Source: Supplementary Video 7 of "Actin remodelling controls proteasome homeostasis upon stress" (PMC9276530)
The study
The authors use budding yeast (Saccharomyces cerevisiae, BY4741 background) to ask how cells control the mRNA of Adc17, a chaperone that helps assemble the proteasome, in normal growth and when the growth-promoting kinase complex TORC1 is inhibited. Part of the work asks where this mRNA sits relative to the actin cytoskeleton.

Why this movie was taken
Fixed cells had been stained for actin, and the authors wanted to look in living cells. Red is Abp1-mKate2, a marker of cortical actin patches (dense networks of branched actin at the plasma membrane). Cyan is PCP-GFP, a coat protein that binds PP7 stem loops placed in the endogenous ADC17 mRNA. Live Airyscan imaging at 30 °C of cells stuck to a dish; no drug treatment is stated for this movie. Single merged panel, 240 frames. The printed clock runs from 00:00 to 01:59, probably minutes:seconds, so about 0.5 s per frame; the interval is not stated. Scale bar 3 µm.

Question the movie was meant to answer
Where is the labelled ADC17 mRNA relative to the cortical actin patches, and how do the two signals behave over time?

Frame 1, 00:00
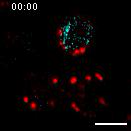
Budding yeast build cortical actin patches where clathrin-coated pits form. Arp2/3 nucleates a branched actin network that drives the membrane inward against turgor, and Abp1 binds that network. In other yeast work Abp1 stays at each patch for roughly 10–20 s, so two minutes should span several generations of patches. ADC17 mRNA encodes a chaperone that helps assemble the proteasome's regulatory particle. PCP-GFP marks this message by binding its PP7 loops, but unbound coat protein also fluoresces, so only discrete, persistent foci are good candidates for mRNA. The movie asks whether such foci stay near patches while the patches turn over.

At the start, the cells are assembling actin actively: Abp1 marks separate, compact patches of unequal brightness, probably reflecting different stages of assembly as well as depth. In the upper cell, patches cluster along one flank and the edge facing its neighbours. That cell holds nearly all the PCP-GFP, as fine speckles plus a brighter, elongated accumulation just inside the patch-bearing flank. The two signals are mostly adjacent, with slight overlap at most, and one frame cannot show attachment. Neighbouring cells have strong Abp1 but almost no PCP-GFP, probably because expression varies or their labelled mRNA lies out of focus; their patches therefore report actin alone.

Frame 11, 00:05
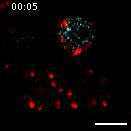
Actin patches are turning over within seconds, while one PCP-GFP focus persists. In the lower cells, a large Abp1 patch and the patches beside it along the edge facing the upper cell dim and disappear, probably as the actin network disassembles around internalising vesicles. Another patch there brightens almost in place from a faint spot, as expected if Arp2/3 is building a new network. At the upper cell's lower edge, two adjoining patches give way to one compact patch; merging or loss of one would look alike.

The upper cell's elongated PCP-GFP accumulation was mostly transient. Its bright core stays near the same flank, making it the best candidate for ADC17 mRNA, while the fine speckles reshuffle too fast to follow. Abp1 beside this focus changes: the signals touch or partly overlap around 00:03–00:04, and a strong patch adjoins it by 00:05. This fits association with an actin-rich region rather than one lasting patch, but chance proximity remains possible.

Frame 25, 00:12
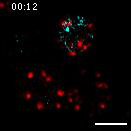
The PCP-GFP focus in the upper cell now outlasts two bouts of actin beside it. The adjoining Abp1 patch is strong at 00:06, dims by 00:07, recovers fully to its brightest at 00:10, then is weak and fragmented by 00:12. The focus blurs into nearby speckles at 00:06–00:07, then reappears at almost the same spot, compact and brighter. Freely diffusing mRNA would probably wander farther, so something likely tethers it. Because the focus does not fade with Abp1 after 00:10, a single patch's actin is an unlikely sole anchor; a longer-lived cortical site is possible. A transcription site or coat-protein aggregate could also stay put, and no nuclear marker excludes the former.

The same cell's lower-edge patch fades while new ones brighten nearby, two lying slightly inward by 00:12, without a comparable PCP-GFP focus. In the lower cells, one patch stays bright for several seconds and is nearly gone by 00:12, while others strengthen, so assembly and disassembly remain unsynchronised.

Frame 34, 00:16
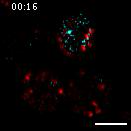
The PCP-GFP focus in the upper cell has now stayed near a second round of actin assembly and loss. Abp1 beside it condenses into a strong patch by 00:13, and two patches are distinct by 00:14. The nearer one appears to move a few tenths of a micron inward until it abuts the focus at 00:15–00:16, then vanishes within about a second. Inward movement followed by loss fits a vesicle internalising and shedding its actin, although replacement by a neighbouring patch could look similar.

The focus also shifts inward by roughly 0.3 µm but persists without that patch. It may be carried with endocytic material, or loosely confined nearby, so it is less fixed than I implied earlier.

On the opposite flank, older patches fade as new Abp1 patches form; a small PCP-GFP cluster lies among them by 00:16, too briefly to call mRNA. In the lower cells many patches dim while a few assemble; a slight focus change could exaggerate this loss.

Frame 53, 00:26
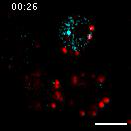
The upper cell's PCP-GFP focus holds its place after nearby actin has gone, so no individual patch seems to anchor it. It loosens around 00:18–00:19, is compact by 00:21, nearly disperses for a moment at 00:25, and is compact again by 00:26 within about 0.1–0.2 µm of where it was. The nearest flank patch stays roughly 1 µm outward and is gone by 00:26. This weakens my suggestion that endocytic material carries it; confinement elsewhere, including a transcription site, fits better.

On the opposite flank, a strong Abp1 patch appears to shift inward over about five seconds, then vanishes by 00:26, probably as a vesicle internalises and sheds its actin. Faint Abp1 along the lower edge gives way to a compact patch, as expected from new branched-actin assembly.

The right-hand lower cell shows a bright, compact PCP-GFP focus that appears abruptly at 00:22 and stays nearly still until 00:25, near its edge. The strong Abp1 patch alongside lies about 0.7–1 µm away, and weaker Abp1 appears within about 0.4 µm by 00:24. Only a faint trace remains at 00:26. Patches in both lower cells change together as the focus is lost, so it probably left the focal plane. Three seconds as one compact spot makes it a good candidate for a cortical mRNA. Labelled message is therefore not limited to the upper cell.

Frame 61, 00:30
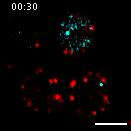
The strongest evidence yet for ADC17 mRNA next to cortical actin now comes from the right-hand lower cell, where stray PCP-GFP is low. Its focus returns at 00:27 beside an Abp1 patch at the cell edge and lasts through 00:30, staying within about 0.2 µm while the actin changes. That patch dims by 00:28–00:29, and actin brightens there again at 00:30, through recovery or a new patch. Their centres lie roughly 0.4–0.5 µm apart, so the signals are adjacent, not coincident. The message may be held at an actin-rich cortical site. Its return within about 0.3 µm of where it was at 00:25 fits a brief dip out of focus.

The upper cell's focus stays put with no strong Abp1 beside it, while both far-flank patches fade, one by 00:28. In the lower cells, a bright pair along the outer edge fades within two seconds and another patch forms nearby. Several patches brighten together, so a slight focus shift may exaggerate new assembly.

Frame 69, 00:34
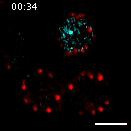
The ADC17 mRNA candidate in the right-hand lower cell now outlasts the actin beside it. Abp1 next to that PCP-GFP focus weakens from 00:30, yet the focus stays compact and almost still through 00:32. It shrinks to a faint smear early in 00:33, about half a second before many patches in all the cells change together and a strong Abp1 patch appears roughly 0.6 µm outward. A focal shift may therefore explain that new patch better than it explains the focus fading; RNA movement in depth or release cannot be excluded. Holding at a longer-lived cortical site still fits, but dependence on one patch looks less likely.

Between the lower cells, an Abp1 patch appears to move about 0.5 µm toward its larger neighbour around 00:30–00:31, and one compact patch remains by 00:34. Rapid movement fits a freed vesicle still carrying actin, though replacement could look alike. The upper cell's PCP-GFP focus shifts roughly 0.3 µm inward after 00:32 with no strong patch beside it, so it is loosely confined, not fixed.

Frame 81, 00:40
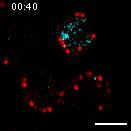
An ADC17 mRNA candidate is again beside cortical actin in the right-hand lower cell, but at a different stretch of cortex. The PCP-GFP focus is missing until 00:36, then a compact spot is clear at 00:37 about 1 µm along the edge from where the earlier focus was lost. Either the RNA moved along the cortex while out of view or a second RNA has come into focus, so this is no evidence of return to one site. The new focus flickers at 00:37–00:39, dims and stretches at 00:39, and is clear again at 00:40. The strong Abp1 patch alongside stays nearly still, while the gap narrows from roughly 0.7 to 0.45 µm, mostly because the focus shifts. The signals remain adjacent rather than coincident.

In the upper cell, Abp1 patches assemble in a row along the flank from 00:37. The PCP-GFP focus is compact until then, breaks up at 00:38–00:39, and by 00:40 a broader cluster abuts those patches, about 0.4 µm nearer the cortex. If this is the same material, it is less confined than I suggested; speckles regrouping could look alike, so a transcription site is not excluded.

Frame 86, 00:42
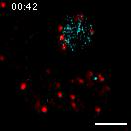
The ADC17 mRNA candidate in the right-hand lower cell stays at its cortical site while the actin around it is remodelled. The strong Abp1 patch beside the PCP-GFP focus disappears within about half a second, yet the focus stays within roughly 0.1 µm and is brightest around 00:41, when neighbouring Abp1 is weak. By 00:42 Abp1 is stronger again about 0.5 µm away, probably a new network near the old site. This supports holding by something longer-lived than one patch. Patches throughout the lower cells change together at 00:41, so a focus shift may explain both the brightening and part of the actin loss.

In the upper cell, the broad PCP-GFP cluster breaks up, regroups briefly beside the flank patches, then disperses, leaving no dominant focus by 00:42. That favours regrouping coat-protein speckles over one confined mRNA or transcription site, weakening my earlier reading, though defocus remains possible. Actin continues to turn over there: lower-edge patches fade while another strengthens farther along the flank.

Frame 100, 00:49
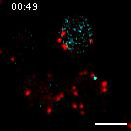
The ADC17 mRNA candidate in the right-hand lower cell briefly overlaps cortical actin, then fades and returns to the same place. Its PCP-GFP focus abuts the outward Abp1 patch at 00:43, and at 00:44 Abp1 extends onto it, centres about 0.2 µm apart. It fades to faint traces by 00:45–00:48, then returns at 00:49 within about 0.1 µm of its old position. It now touches a different patch on its other side, with centres about 0.4 µm apart, while the strong outward patches lie about 1 µm away. The faint traces suggest one RNA dipping out of focus, though a second arrival is possible. Patches across both lower cells change together as it brightens, so part of this actin exchange may be a change of focal plane.

In the left-hand lower cell, a patch bright for several seconds is replaced at that same step by one about 0.7 µm away. Because the whole field changes then, I cannot read this as a vesicle moving inward.

In the upper cell, the higher flank patches are lost by 00:46 and another forms there by 00:49. PCP-GFP gathers beside the flank at 00:45 but scatters by 00:46, supporting my reading of regrouping speckles.

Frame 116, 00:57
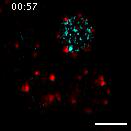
The ADC17 mRNA candidate in the right-hand lower cell changes actin neighbours while staying at the same stretch of cortex, which again supports a holding site that outlives single patches. The inner Abp1 patch it touched weakens by 00:51 and is lost by about 00:53, probably through disassembly. The PCP-GFP focus meanwhile shifts about 0.3–0.4 µm along the edge, mostly by 00:52, toward the strong outward patch, then stays nearly still. That patch abuts it at 00:55, with centres about 0.35 µm apart, and early in 00:57 fresh Abp1 overlaps the focus, centres about 0.2 µm apart. Nearly eight seconds as a compact focus makes random speckle unlikely. It is gone half a second later as many patches in both lower cells change, so defocus is likely again.

In the upper cell, PCP-GFP gathers at 00:53 into a bright focus that is compact from 00:54 until early 00:57. It lies within about 0.4 µm of where the early focus sat at 00:30, about 0.8 µm inside the flank, which revives a long-lived confined site as an explanation. It then disappears as another focus appears 1.3 µm away beside a strong lower-edge Abp1 patch. Two RNAs changing focus, or regrouping, fits better than one tethered RNA. The row of flank patches is replaced by that lower-edge patch, consistent with continuing endocytic turnover.

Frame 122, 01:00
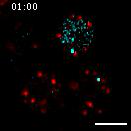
ADC17 mRNA candidates now sit beside cortical actin in two cells at once, and both outlast the actin next to them. In the upper cell, the lower-edge PCP-GFP focus stays compact throughout, shifting only about 0.3 µm outward. The strong Abp1 patch abutting it fragments by 00:59 and is gone by 01:00, while a patch on its other side strengthens, with centres still roughly 0.4 µm apart. I treated this signal as possibly regrouped speckle, but its persistence makes it the best RNA candidate in this cell.

In the right-hand lower cell, the focus returns at 00:58 near its old site, supporting a brief dip out of focus. It stays within about 0.2 µm as its Abp1 neighbour weakens to a faint remnant. The signals are adjacent rather than coincident, so the RNA may be held by something longer-lived at the endocytic cortex.

In the left-hand lower cell, a patch condenses from diffuse Abp1, then vanishes within about half a second, probably through disassembly or loss from focus.

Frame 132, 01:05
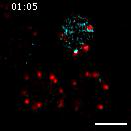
The ADC17 mRNA candidate in the upper cell moves from beside cortical actin to overlapping it, the longest overlap so far. Its PCP-GFP focus stays compact for the whole interval and shifts about 0.3 µm along the lower edge toward the neighbouring Abp1 patch. The signals overlap from about 01:03, narrowing the gap between centres from roughly 0.4 to 0.2 µm, and stay that close for about two seconds. The patch strengthens by 01:04 and is weaker at 01:05, while the focus remains. The RNA is probably loosely held where endocytic actin assembles, so "adjacent rather than coincident" is not a fixed rule; overlap in depth could look alike. About 1 µm away, Abp1 appears, fragments and strengthens again, consistent with new actin assembly.

In the right-hand lower cell, the focus stays within about 0.1 µm until early in 01:05 as faint patches beside it change and a strong one develops about 1 µm outward. Only a faint trace remains half a second later, when patches in all the cells change together, so defocus is likelier than release.

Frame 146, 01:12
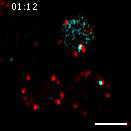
ADC17 mRNA candidates now exchange actin neighbours in both cells, with partial overlap replacing simple adjacency. In the upper cell, the PCP-GFP focus separates from the Abp1 patch it overlapped: the gap between centres widens from about 0.2 to 0.5 µm by 01:09–01:10, while that patch is still strong, and the patch only dims afterwards. The focus shifts about 0.5 µm in total and by 01:11–01:12 partly overlaps Abp1 on its other side, where actin has split or been renewed. Leaving an intact patch argues against firm binding to one network; loose retention in an endocytic zone fits better, though chance encounters remain possible.

In the right-hand lower cell, the focus returns at 01:06, supporting defocus. Its strong outward neighbour is lost by about 01:08 as Abp1 strengthens nearer the RNA, overlapping it at 01:09–01:10, centres about 0.1 µm apart. The focus vanishes at 01:11 and is bright again at 01:12, partly overlapping a compact patch within about 0.2 µm of its place at 01:10. These are its closest contacts with actin so far, although overlap in depth could contribute.

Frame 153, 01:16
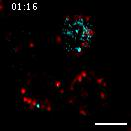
ADC17 mRNA candidates now appear at the actin-rich cortex of a third cell. In the left-hand lower cell, a compact PCP-GFP focus appears at 01:13 touching the Abp1 patch at the cell's lower edge, where only a faint trace lay at 01:12. It is absent around 01:14–01:15, then returns within about 0.2 µm. The patch stays in place meanwhile, so a brief dip out of focus or a second RNA arriving both fit. By 01:16 the centres lie roughly 0.5 µm apart, and neighbouring Abp1 has resolved into a row of patches, probably new endocytic sites assembling.

In the upper cell, the strong Abp1 flanking the focus weakens abruptly midway through 01:13 and is mostly gone by 01:14, while the focus stays compact, shifting only about 0.3 µm. Patches in all three cells change at that same moment, so the actin may have left the focal plane rather than disassembled; this is weaker evidence that the RNA outlasts its actin than the earlier losses.

In the right-hand lower cell, the focus disappears at that same step and has not returned, although strong Abp1 occupies nearly the same site. Defocus is the simplest reading, with departure possible, so this does not show that the RNA has left its actin.

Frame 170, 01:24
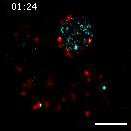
ADC17 mRNA candidates persist or reappear in all three cells, again without needing strong actin beside them. In the right-hand lower cell, a compact PCP-GFP focus is bright at 01:24 with only faint Abp1 around it. An Abp1 patch occupied almost that spot at 01:21 but was lost by 01:23. Retention at a recently used endocytic site fits, though arrival or return to focus by chance remains possible.

In the left-hand lower cell, the focus is missing at 01:19–01:20, present at 01:21, barely detectable at 01:23 and back at 01:24, all within about 0.4 µm. It now partly overlaps Abp1. Repeated dips out of focus are the simplest reading.

The upper cell's focus stays compact until 01:20, spreads at 01:21, then regroups weaker about 0.3–0.4 µm away, so loose confinement or speckle regrouping both fit. Meanwhile, elongated Abp1 on the left flank condenses into a strong patch by 01:21, probably new branched-actin assembly.

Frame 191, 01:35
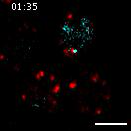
The ADC17 mRNA candidate in the upper cell now reaches its closest association with actin yet. The loose PCP-GFP signal tightens into a compact focus between 01:28 and 01:33 and moves about 0.4 µm outward, toward a lower-edge site where diffuse Abp1 has built into a strong patch by 01:30. The two signals coincide within 0.1 µm for about a second at 01:32–01:33, then lie side by side at 01:35, centres about 0.25 µm apart. Capture at an active endocytic zone fits, though regrouped speckle or overlap in depth remains possible.

The lower cells are harder to read because patches in all the cells change together late in 01:29. At that step the left-hand cell's focus loses its Abp1 neighbour but remains visible, and the right-hand cell's focus, faint at 01:26–01:28, brightens about 0.7 µm away with little Abp1 touching it. A new focal plane could produce both. Afterwards the right-hand focus stays compact for about three seconds without strong actin against it, then fades by 01:33–01:34. The left-hand focus is missing at 01:31, back at 01:32–01:33 and only a streak by 01:35.

The upper cell's left-flank patch, condensed by 01:21, is lost at the same step, so its full lifetime is not shown. Fresh patches strengthen along the lower cells' facing edges.

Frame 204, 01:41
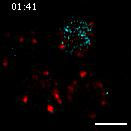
The ADC17 mRNA candidate in the upper cell stays on its actin until that actin is almost gone, then outlasts it briefly. Beside its compact PCP-GFP focus, Abp1 breaks into a loose arc at 01:36–01:37 and shrinks to a remnant the focus overlaps at 01:38, centres about 0.2 µm apart. Early in 01:39 the remnant coincides with the focus, and it is gone by 01:40, probably as the endocytic network disassembles. The focus then drifts about 0.3 µm, loosens at 01:40 and disperses by 01:41. Loss shortly after the actin fits release from a spent site. Patches in all the cells change together at 01:37, too early to explain the dispersal, but separate movement out of focus remains possible.

In the left-hand lower cell, the focus is compact at 01:36, lies about 0.6 µm inward at 01:37 and is gone at 01:38, with no strong Abp1 touching it. This RNA, if it is one molecule, moves more freely than I suggested.

In the right-hand cell, a row of patches lines the outer edge after the 01:37 change. A focus appears there at 01:40, near a spot Abp1 had just vacated, and is weaker by 01:41. New patches strengthen elsewhere on both lower cells.

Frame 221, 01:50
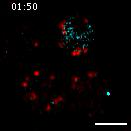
ADC17 mRNA candidates now behave differently in the two lower cells. In the right-hand cell, the PCP-GFP focus is bright at 01:42, weakens to a flickering spot between two Abp1 patches at 01:43–01:45, then recovers by late 01:45, after those neighbours have gone. It is then little brighter than at 01:42, so this is recovery rather than evidence of RNAs clustering. Focus is the simplest cause: the left-hand cell's patches resolve into a peripheral ring at the same step, suggesting a plane nearer mid-cell. The focus stays compact within about 0.3 µm through 01:50 with only faint Abp1 nearby, so local patch actin is not needed to hold it moment to moment. A coat-protein aggregate also remains possible.

In the left-hand cell, a focus lies inward at 01:43–01:44. PCP-GFP then appears about 1 µm away beside cortical Abp1 from late 01:45, is missing there at 01:48, overlaps Abp1 early in 01:49 and is weak by 01:50. Travel to the cortex or a second RNA both fit, and the jump coincides with the focus change.

The upper cell assembles a row of patches along its lower edge by 01:47, condensing into a strong pair by 01:50. PCP-GFP specks touch this new actin, but none persists long enough to call RNA.

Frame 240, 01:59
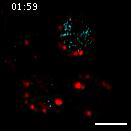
ADC17 mRNA candidates end the movie as they have behaved throughout: meeting cortical actin, then parting from it. In the left-hand lower cell, several Abp1 patches assemble close together by 01:55. A bright, compact PCP-GFP focus nearly coincides with them at 01:56, centres about 0.2 µm apart. By 01:58 it lies roughly 0.9 µm away, mostly because the focus has moved inward while the Abp1 stays strong; only faint specks remain at 01:59. If this is one RNA, it left intact actin, which argues for brief, loose contact rather than firm binding.

In the right-hand cell, the bright focus stays compact through 01:53 without strong Abp1 beside it, then is gone by 01:55. Patches in both lower cells change at that step, so defocus is likelier than release.

In the upper cell, an Abp1 patch lies inward of the lower edge at 01:55–01:56, briefly overlapped by PCP-GFP, and is gone by 01:58, possibly an internalised vesicle shedding actin.

Overall, the candidates repeatedly visit actin-rich cortex but do not follow individual patches.

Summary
Yeast cells continually build Arp2/3-branched actin at endocytic sites and dismantle it as vesicles internalise. Abp1 reports this turnover throughout the movie: patches appear, sometimes seem to shift inward, and vanish within seconds, such as one beside the upper cell's early focus that is strong at 00:13 and gone by 00:16. About every eight seconds from 00:25, patches in several cells change at once, probably from a focus adjustment or a short acquisition gap, so changes at those moments are not safely biological. PCP-GFP foci, the candidates for ADC17 mRNA, behave differently. In the upper cell, an early focus stays near one place until about 00:37, often without strong actin beside it, breaks up, and a focus sits close by again at 00:54–00:57. A lower-edge focus there from 00:57 outlasts one Abp1 neighbour, overlaps another around 01:03–01:05, separates from it while it is still strong, and meets actin again at 01:32–01:33. In the right-hand lower cell, foci come and go from 00:22 at several stretches of the same edge, not one fixed site. The left-hand lower cell shows one from 01:13. The mRNA may be loosely retained near the endocytic cortex, while individual patches come and go.

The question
The movie answers this partly. Candidate ADC17 mRNAs often lie beside cortical patches, with centres roughly 0.4–0.5 µm apart (00:30, 00:57, 01:16), and sometimes overlap or coincide (01:10, 01:32–01:33, 01:39, 01:56). Contact is intermittent. Foci outlast neighbouring actin (00:41, 01:00, 01:40), leave strong patches (01:09, 01:58), and persist with only faint Abp1 nearby (01:46–01:53). The movie therefore supports frequent proximity but not stable attachment to individual patches. Much of the proximity is expected for a spot at an actin-rich cortex. The right-hand focus is within 0.6 µm of a strong patch in 40% of frames, against 24% when the same positions are compared with patches from other times; the left-hand and upper lower-edge foci show little excess (43% against 37%, 57% against 55%). Contacts closer than 0.3 µm show no clear excess. The movie cannot show that actin holds or moves the RNA: there is no actin disruption or unrelated control mRNA, PCP-GFP also fluoresces unbound, cells are few, and focus changes interrupt tracks.

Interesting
1. Some cortical foci outlast successive patches. An early endocytic scaffold could hold the RNA: other work shows that Ede1 interacts with ADC17 mRNA and recruits it to cortical actin patches after stress, dependent on Ede1 phase separation (PMC10792233). Cortical ER is another possibility. Confidence is moderate for persistence and low for the anchor here. Track foci in 3D with Ede1 and Abp1 together, with and without Ede1, then add latrunculin or CK-666.

2. The upper cell's early focus sits inside the cell, clear of strong actin at 00:30, stays roughly in place for tens of seconds, and a focus returns near that place at 00:54–00:57. It could be a transcription site, a confined RNA or a coat-protein aggregate. Confidence is low, because it breaks up in between. Add a nuclear marker, ADC17 single-molecule FISH and a strain lacking PP7 loops.

3. In the left-hand cell at 01:56–01:58, a focus overlapping strong Abp1 ends about 0.9 µm from it within roughly 1.5 seconds while the actin stays strong, with no field-wide focus step then. The RNA could have diffused away or transferred to an actin cable. Confidence is moderate for the separation and low for the mechanism. Image RNA, Abp1 and the cable marker Abp140 together in fast z-stacks, before and after latrunculin.

